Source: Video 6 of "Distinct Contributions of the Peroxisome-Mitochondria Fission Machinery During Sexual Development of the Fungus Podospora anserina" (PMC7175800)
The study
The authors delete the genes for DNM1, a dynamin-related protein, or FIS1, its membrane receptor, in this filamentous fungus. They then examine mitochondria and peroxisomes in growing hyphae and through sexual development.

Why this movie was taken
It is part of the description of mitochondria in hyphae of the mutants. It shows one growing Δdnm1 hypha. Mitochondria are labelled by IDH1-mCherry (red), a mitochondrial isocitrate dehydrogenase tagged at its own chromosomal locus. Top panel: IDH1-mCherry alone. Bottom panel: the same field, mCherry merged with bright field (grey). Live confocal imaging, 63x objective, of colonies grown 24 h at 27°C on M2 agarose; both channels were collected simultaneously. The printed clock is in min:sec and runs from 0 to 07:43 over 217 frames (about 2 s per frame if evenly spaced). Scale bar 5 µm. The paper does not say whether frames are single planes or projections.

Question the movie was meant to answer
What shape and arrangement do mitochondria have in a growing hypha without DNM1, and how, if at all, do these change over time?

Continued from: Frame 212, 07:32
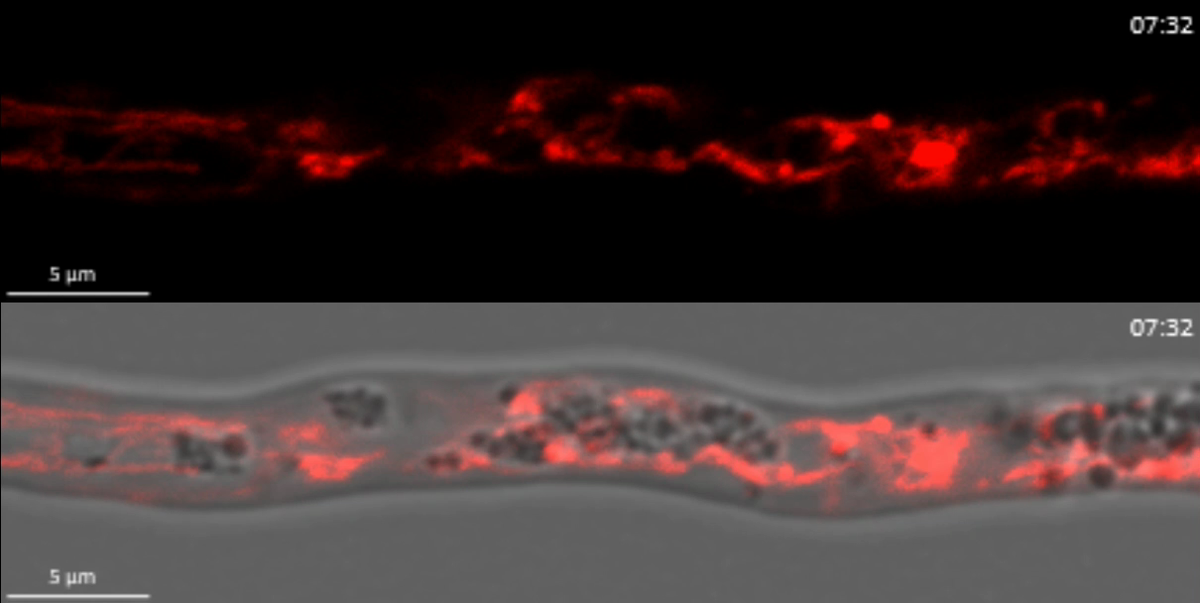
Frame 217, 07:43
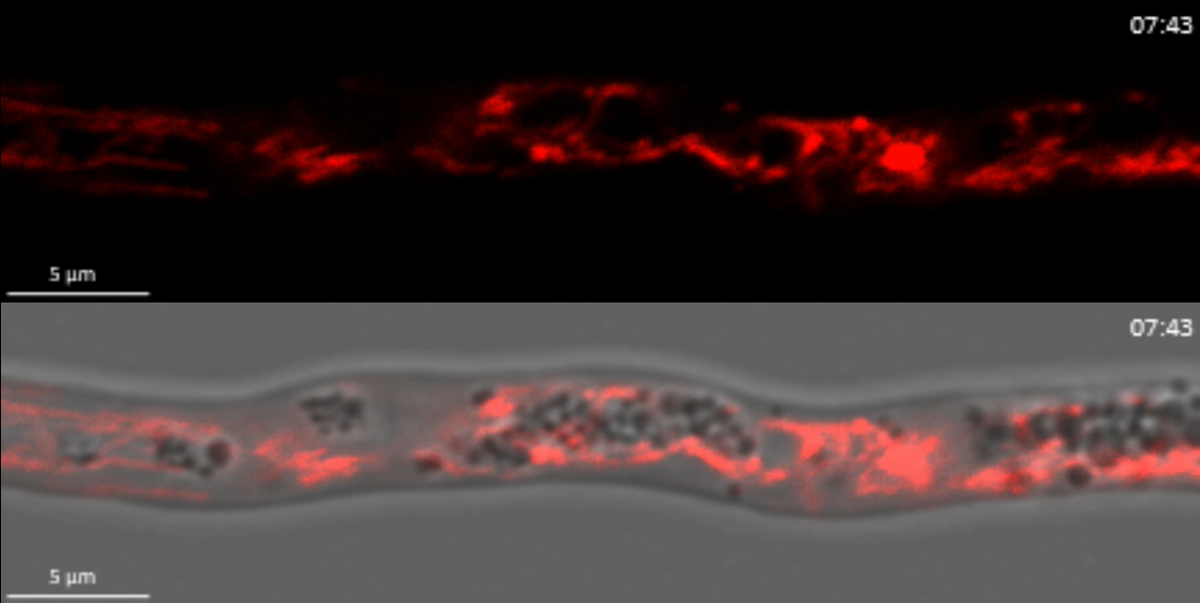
The mitochondria are still remodelling without DNM1 as the cytoplasm drifts toward the apex. The second large body keeps its compact core while advancing about 1 µm in 11 s. A loop becomes clearer beneath it, favouring a clump or swelling attached to tubules over a body unravelling completely. The first body spreads into limbs that nearly ring the clear oval compartment; both advance together, as if the mitochondria were draped around it.

Smooth, parallel tubules persist toward the apex, and a strand near the cortex sharpens, probably by entering focus. The forward patch and hoop region remain visibly separated, so their connection is unresolved. The granules near the upper wall gain about 0.9 µm, but one ahead of the hoop under 0.5 µm, so transport stays uneven.

Overall, this hypha contains long, looping mitochondria that beaded in brief pulses from 02:02 to 03:06, stayed beaded for more than two minutes, then eased, mainly ahead, without regaining the smoothness of the start. Large bodies came in from behind and lost bulk. No division is demonstrable, but hidden links, fusion and rare DNM1-independent scission remain possible. The study's wild-type movie shows shorter mitochondria with no such pulses and no large bodies over about 5 min; its Δfis1 movies show long tubules and large round bodies. That points to loss of fission for the tubules and bodies, though each movie shows only one or two hyphae.

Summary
The growing hypha extends at its apex while cytoplasm and organelles follow. Mitochondrial fission normally balances fusion; without DNM1, long tubules are expected. At 0000, IDH1-mCherry marks looping tubules packed behind a clear apical zone, with sparser strands farther back. The tip advances nearly 2 µm by 0:30, then leaves view by 0:51, so later frames follow progressively older cytoplasm as contents drift apically past fixed wall bends, with one brief surge at 01:52–01:57.

The tubules bend, slide and drape around granule-filled compartments, as in the hoop at 01:57. One strand beads briefly at 02:02 and 02:08–02:13. The whole visible hypha beads at 02:30–02:34, recovers, beads at 02:47–02:53 and 03:02 with partial recovery, then stays beaded from 03:10 until roughly 05:50. It then eases, mainly toward the apex, but never regains its first smoothness. One strand piece slides about 3 µm by 04:28, and the thread behind it slides back about 2 µm, then forward again by 05:21. Large bodies enter from about 02:50 and 04:25 and are carried forward without visible division. The first loses bulk from about 04:30 and opens out by 06:58; the second loosens by 07:32. At 07:43 smooth parallel tubules ahead coexist with a compact bright core behind. Unequal organelle speeds suggest flow plus motors, with occasional tethering.

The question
The movie answers this partly. Mitochondrial form is clear: long tubules are concentrated near the apex (0000), strands and hoops surround compartments farther back (01:57), and large bodies are joined to finer tubules (04:28, 06:23). The arrangement changes continually through transport, bending and beading, so this is not a frozen network. The large bodies entered from behind, so they need not have formed during filming.

Whether the network is fully continuous remains unresolved. Breaks opened and closed, and thin necks, focus or fusion could explain them; no division was demonstrable. In the study's wild-type movie the mitochondria are shorter, with no beading pulses and no large bodies in about 5 min. Its Δfis1 movies show long tubules and large round bodies. Long form and bodies therefore probably follow from losing fission, but with one or two hyphae per movie, and possibly different light doses, this is not proof.

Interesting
1. The tubules bead and recover within seconds (02:02, 02:34–02:38), then stay beaded for minutes. I am fairly sure of the shape change, because bright-field focus does not change with it, but unsure of its cause or of continuity at the necks. *Aspergillus* mutants lacking the same dynamin or its receptor constrict transiently, far more often with hydrogen peroxide, and chelating calcium blocks that induced response (PMC9410301). In human fibroblasts with impaired fission, laser light causes reversible pearling with intact double membranes (PMC11853634). The beading begins after two minutes of imaging, so light damage is a serious possibility. Varying the laser dose, imaging calcium and photobleaching across necks would test this.

2. Large bodies form bright masses linked to tubules (05:26), and later lose bulk (06:58, 07:32). They could be undivided swellings, perhaps holding clustered mitochondrial DNA as in the bulbs of a human cell line (PMC7993880), or folded clumps. I am confident they exist, but not about their structure. Electron tomography, DNA staining and *DNM1* complementation would help.

3. Mitochondria curve around granule clusters and a clear oval compartment (01:57, 06:23, 07:43). This could mean organelle contact or merely crowding. Proximity is clear, though contact is a guess. Nuclear, vacuolar and lipid markers with volumetric imaging would identify partners; comparing co-movement with and without microtubules or actin would test tethering.

